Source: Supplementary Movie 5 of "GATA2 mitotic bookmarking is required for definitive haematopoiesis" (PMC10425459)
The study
The authors ask which blood-forming transcription factors stay on chromatin during mitosis and which leave it, which parts of the GATA2 protein matter for this, and what it means for blood development.

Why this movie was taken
It is part of a set testing GATA2 point mutations found in patients. Human HEK 293T cells carry mCherry fused to GATA2 with the L359V mutation (red), which lies in the C-terminal zinc finger and was earlier reported to increase DNA-binding affinity. They also carry H2B-mTurquoise (blue), which marks DNA. Overlap of red and blue looks pink or purple. The frames supplied are a single panel with both colours merged on black; the legend also mentions phase contrast, which is not evident in them. Live fluorescence imaging, one picture every 5 min, clipped by the authors to cover one cell division and played at 4 frames per second. The printed clock runs from 0 to 102 min. Scale bar 10 µm.

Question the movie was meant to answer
Where is the red mutant protein relative to the blue DNA signal as a cell divides, and does this change over time?

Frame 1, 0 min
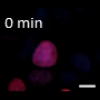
The central HEK 293T cell is still in interphase, or at most entering prophase: mCherry-GATA2(L359V) and H2B-mTurquoise overlap throughout one rounded nucleus about 15 µm across, with no condensed chromosomes resolved. The mutant protein stops sharply at the nuclear edge, with almost none in the cytoplasm, so import is working and the nuclear envelope is probably intact. Overlap at this stage shows only that both proteins share the nucleus; at this resolution it cannot separate DNA-bound GATA2 from protein free in the nucleoplasm. Slight unevenness, with relatively more mCherry toward parts of the rim, may reflect chromatin texture.

GATA2 is a blood-forming transcription factor that binds GATA motifs through its zinc fingers. L359V alters the C-terminal finger and was earlier reported to strengthen DNA binding. H2B, built into nucleosomes, marks chromatin throughout the cycle. Division is the real test: once the envelope breaks down, unbound GATA2 can spread through the cell, while bound protein should stay with the chromosomes. Many factors leave mitotic chromatin, often because phosphorylation or compaction weakens binding, whereas some remain as possible "bookmarks".

Neighbouring nuclei carry very different amounts of the two markers, as expected from uneven transgene expression, and since HEK cells are kidney-derived, this tests chromatin binding rather than blood development itself.

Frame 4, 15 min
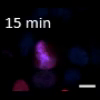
The central cell has entered mitosis, and its nuclear envelope has probably broken down between 10 and 15 min. Its nucleus kept a smooth outline at 5 min and was indented and coarser by 10 min, as expected in prophase. By 15 min the chromatin is a bright, lumpy, elongated mass with a dimmer, broader part at one end, best read as prometaphase chromosomes not yet aligned. H2B nearly doubles in brightness there, mainly as expected when condensin-driven compaction packs the same histones into less volume; interphase neighbours also brighten by up to about a third in this frame, so part of the rise is not biological.

GATA2(L359V) now splits into two pools. Some still overlaps the chromosomes, while a faint mCherry haze lies beside them in space that lacks H2B, as freed protein would once the barrier is lost. On the chromosomes mCherry stays about as bright as at 10 min while H2B climbs, so the mutant has not concentrated in step with the DNA. This suggests partial retention with some release, although blur and unaligned chromosomes above or below focus could contribute to the overlap.

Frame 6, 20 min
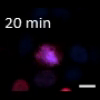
The cell is still in prometaphase, with its chromosomes being drawn together. The elongated chromatin of 15 min has become a shorter, wedge-shaped mass whose brightest part is about 8 µm long, flanked by a dimmer, ragged shoulder. Spindle microtubules and motors probably drive this gathering, though neither is labelled. No clean metaphase plate has formed, so the shoulder probably holds chromosomes that are unaligned or out of focus; a tilted plate would look similar.

Both GATA2(L359V) pools persist. The mCherry haze now lies on both sides of the chromosomes and spans about 17 µm, which fits released protein spreading through the cytoplasm and strengthens the case for envelope breakdown. Yet mCherry is still clearly strong where H2B is brightest, so the chromosomes have not excluded the mutant, and some is probably bound there. Because the H2B signal looks close to saturation in this core, the merged colour cannot tell us what fraction stays bound.

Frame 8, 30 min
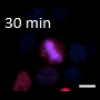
The cell has brought its chromosomes to the spindle equator and is now in metaphase, or very close to it. The wedge of 20 min had become an uneven, ragged band by 25 min, and is now a straighter plate about 15 µm long and 4–5 µm thick, seen nearly edge-on. The shoulder has largely merged into it, which supports unaligned chromosomes. One end remains broad, so a few may still be congressing or the plate may be slightly tilted.

This geometry gives a cleaner test of GATA2(L359V). mCherry is clearly stronger along the whole plate than in the cytoplasm on either side, as expected if much of the mutant binds mitotic chromosomes, while the weaker haze fits a persisting released pool. H2B-positive neighbours show little mCherry, arguing against bleed-through, though they are far dimmer. Whether the stronger DNA binding reported for L359V causes this retention cannot be judged without wild-type GATA2.

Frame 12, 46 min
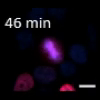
The cell is holding in metaphase. Its chromosomes stay gathered at the spindle equator from 30 to 46 min as a plate about 13–15 µm long, with no sign of sister chromatids separating. The plate looks somewhat broader at 35–41 min and narrow again by 46 min, and the broad end seen at 30 min has narrowed, which fits the last chromosomes settling into line or a change in tilt. The hold probably reflects the spindle checkpoint, which in other cells delays anaphase until every kinetochore is properly attached, although neither kinetochores nor checkpoint proteins are labelled here.

GATA2(L359V) remains strongest along the plate throughout, so its association outlasts the compaction phase and persists at full alignment. Individual molecules may still bind and exchange rapidly. The flanking mCherry haze drops by about half between 30 and 35 min but is still detectable at 46 min, so a released pool remains; rebinding or a focus shift could explain the drop. The balance of the two markers on the plate shows no net shift over this interval: H2B brightens in all nuclei at 35–41 min and falls back by 46 min, so that swing is not a change in GATA2 binding.

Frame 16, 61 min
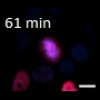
The cell stays in metaphase until at least 56 min, then its chromosomes may be starting to part. The plate is straight and compact at 56 min, but by 61 min it has broadened from about 5 to roughly 6–7 µm and shortened from about 14 to 12 µm, with no gap or dimmer interior between two sets. Early anaphase could look like this: in other cells, separase cuts cohesin once the checkpoint is satisfied, and the spindle pulls sister chromatids apart. A plate rotating toward the viewer or drifting out of focus would also look broader, and the plate was about as broad at 35–41 min without separating, so two separated sets are needed to confirm anaphase.

GATA2(L359V) still follows the chromosomes. mCherry widens together with H2B, and the haze around them stays weak, at much the same level as at 46 min, so the mutant shows no mass release and the small off-chromosome pool has not been cleared through the long metaphase. The plate shifts slightly toward mCherry, but H2B is also a little dimmer in non-dividing neighbours, after rising and falling earlier, and total mCherry in the cell is nearly flat. A fluctuation in H2B signal with a tighter, sharper plate explains this better than new GATA2 loading.

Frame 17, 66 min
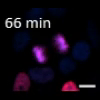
The cell has entered anaphase and has already moved its sister chromatids well apart, so the broad plate at 61 min was probably the first stage of separation. H2B now marks two roughly parallel, bar-like chromosome sets, each about 10–12 µm long, with centres about 15 µm apart. Covering most of that distance within 5 min means each set moved at very roughly 1–1.5 µm/min, as expected when kinetochore fibres shorten and the spindle elongates, though neither is labelled.

GATA2(L359V) travels with both sets, and its free pool disappears at the same step. The haze that flanked the plate up to 61 min is gone by 66 min, both between the sets and around them, while total mCherry in the cell is unchanged and the chromosomes are at least as bright. Loss by degradation or bleaching fits poorly, so released mutant has probably rebound. In other cells CDK1 is switched off in early anaphase, letting proteins such as RepoMan load onto chromosomes (PMC4703885), and a similar loss of inhibitory phosphorylation could act here; a pool diluted below the display threshold remains possible. Because the envelope has probably not resealed, chromosome binding explains this better than nuclear import. The dimmer fringe facing the midzone, carrying both markers, could be trailing chromosome arms or blur. Both sets look similarly loaded, so each future daughter probably inherits chromatin already carrying the mutant.

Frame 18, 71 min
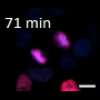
The cell is finishing anaphase and is probably entering telophase. Its two chromosome sets have moved only from about 15 to 17–18 µm apart, roughly 0.3 µm/min each, so the fast phase was over by about 66 min. This residual movement probably comes mainly from spindle elongation, with the chromosomes already near the poles. One set has lost most of its dim fringe facing the midzone and become a tighter bar, which fits trailing arms being drawn in, although a focus change could also sharpen it. The other stays more blurred. Cytokinesis cannot be judged because neither membrane nor cytoplasm is labelled.

GATA2(L359V) remains on both sets, and the cytoplasm and midzone stay nearly dark, so chromosome segregation has not visibly shed it. mCherry on the sets is slightly brighter, by about a tenth on each, while their H2B does not fall and total mCherry is unchanged. Tighter packing, focus or further rebinding could explain this; H2B bleaching does not, although H2B is close to saturation in both sets. Import into reforming nuclei may also begin around now, so from here retention becomes harder to distinguish from nuclear re-entry.

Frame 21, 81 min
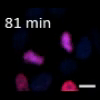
The dividing cell is in telophase, and its two chromatin masses are becoming daughter nuclei. They keep moving apart, with centres going from about 17 µm at 71 min to 19 µm at 76 min and 22 µm at 81 min, and they tilt so they are no longer parallel. Cytokinesis and the daughters starting to spread probably now add to spindle elongation, though no furrow or membrane is visible.

Both sets are tight bars at 76 min; by 81 min both are dimmer, and one is clearly broader. This fits the start of decondensation, which spreads the same H2B through more volume, although focus or rotation could contribute. Neither nucleus is round yet.

GATA2(L359V) dims and broadens with H2B, without a visible mCherry haze around either set. Because the midzone was already nearly dark in anaphase, most visible mutant probably arrived on the chromosomes. Import may add some: a dilute cytoplasmic pool below the display threshold cannot be excluded.

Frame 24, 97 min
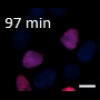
The daughter cells are leaving mitosis and rebuilding interphase nuclei. The chromatin bars of 81 min have opened into rounded nuclei about 11–13 µm across, mostly by thickening from roughly 6–7 µm, while H2B dims as the same histones occupy more volume. This supports the decondensation suggested earlier over a simple focus change. One daughter had already broadened by 87 min and its sister caught up by 92–97 min, so they run slightly out of step. Their nuclei drift to about 26 µm apart, slower than before, probably as the daughters spread. Both taper toward each other, perhaps shaped by leftover midzone microtubules, which are unlabelled.

GATA2(L359V) expands with H2B and fills both nuclei at similar levels, with the cytoplasm still dark. The nuclear envelope has probably reformed, so overlap again cannot separate DNA-bound from free nuclear protein. No conspicuous cytoplasmic pool drains into the nuclei, consistent with most visible mutant having travelled on the chromosomes. From about 87 min a patch in one nucleus carries roughly a third less mCherry and a quarter less H2B than its surroundings. It is therefore a DNA-poor region, possibly a reforming nucleolus, and not a place where the mutant alone is missing.

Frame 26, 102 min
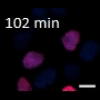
Division is essentially complete, and the daughters have settled into early interphase. Their nuclei stay about 11 by 13 µm and 26 µm apart, so the fast phase of chromatin decondensation and the separation of the daughters have both levelled off. One nucleus loses some of its taper, as a swelling nucleus might while its envelope and lamina take shape, although neither is labelled. Both remain smaller than the 15 µm parent nucleus, as expected with half the chromatin each and growth still ahead.

GATA2(L359V) fills both nuclei at similar levels, and the cytoplasm stays dark. The patch poor in both mCherry and H2B persists in the same nucleus, so it is probably real organisation, and a reforming nucleolus is the likeliest candidate without a nucleolar marker.

Across this division, some mutant probably escaped when the envelope broke down and a small pool stayed off the chromosomes until 61 min, then vanished as the sister chromatids separated. Most visible protein stayed with the chromosomes from metaphase through anaphase and reached both daughters. This supports mitotic retention in this cell, but wild-type GATA2 in the same cell type is needed to judge what L359V changes.

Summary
GATA2(L359V) can bind chromatin through its zinc fingers, while H2B follows the DNA itself. At 0 min both filled one interphase nucleus. By 15 min the cell was in prometaphase: chromosomes had compacted, the envelope had probably broken down, and some mutant spread as a weak cytoplasmic haze while most stayed over the chromosomes. A metaphase plate formed by about 30 min and held until at least 56 min, probably under spindle checkpoint control. It broadened at 61 min, and sister chromatids were clearly apart by 66 min. The mutant stayed strongest on the plate and then travelled with both chromosome sets; the haze, still present at 61 min, was gone by 66 min without loss of total mCherry. In telophase (about 71–81 min) the sets moved further apart and began to loosen. By 97–102 min they had decondensed into two rounded nuclei, similarly loaded with mutant, with envelopes probably rebuilt. The simplest reading is partial release at envelope breakdown, a small free pool through metaphase, rebinding at anaphase and chromosome-bound inheritance, perhaps with fast exchange throughout.

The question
The movie answers the question clearly for location and partly for amount. GATA2(L359V) shares the nucleus with DNA at 0 min, lies mainly on chromosomes with a weak surrounding haze from about 15 to 61 min, and is almost wholly chromosome-associated in anaphase (66–71 min) and telophase (81 min). It fills both daughter nuclei by 97–102 min. So it does change over time: a minor pool appears off the DNA, peaks around 20–30 min, falls by about half by 35 min, persists through metaphase and is lost at anaphase. The plate at 30 min and the separated sets at 66 min are the best evidence, because the nuclear barrier is probably absent then. The exact bound fraction cannot be read from these images. In the study's companion movies, the C373R mutant in the same cell type shows what loss looks like: just outside its metaphase plate mCherry is roughly half to four-fifths as bright as on the chromosomes, against about a tenth here. Wild-type GATA2 in fibroblasts behaves like L359V, but in another cell type, so single cells cannot show whether L359V binds mitotic chromosomes more tightly than normal.

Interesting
First, the free pool disappears between 61 and 66 min, as sisters separate, while total mCherry stays level. Wild-type GATA2 in the fibroblast movie also has a haze on the metaphase plate that is gone once the sets are apart. I think rebinding is likely, perhaps because CDK1 is switched off in early anaphase (PMC4703885); dilution below the display threshold is the main alternative. FRAP across the metaphase–anaphase switch, separate-channel z-stacks and a CDK1 inhibitor added in metaphase would test it.

Second, metaphase lasts at least 26 min. The C373R cell, which does not retain GATA2 well, also holds its plate for roughly 25 min, so nothing here points to an effect of L359V. Many cells with graded GATA2 levels and mCherry-only controls would test whether abundant GATA2 or light slows division.

Third, a neighbouring nucleus has a discrete hole, clear at 61 min, and one daughter has a patch from about 87 to 102 min. Both are poor in H2B as well as mCherry, so they are probably nucleoli or other DNA-poor regions and do not show selective exclusion of GATA2. Co-imaging fibrillarin or NPM1 would confirm this.

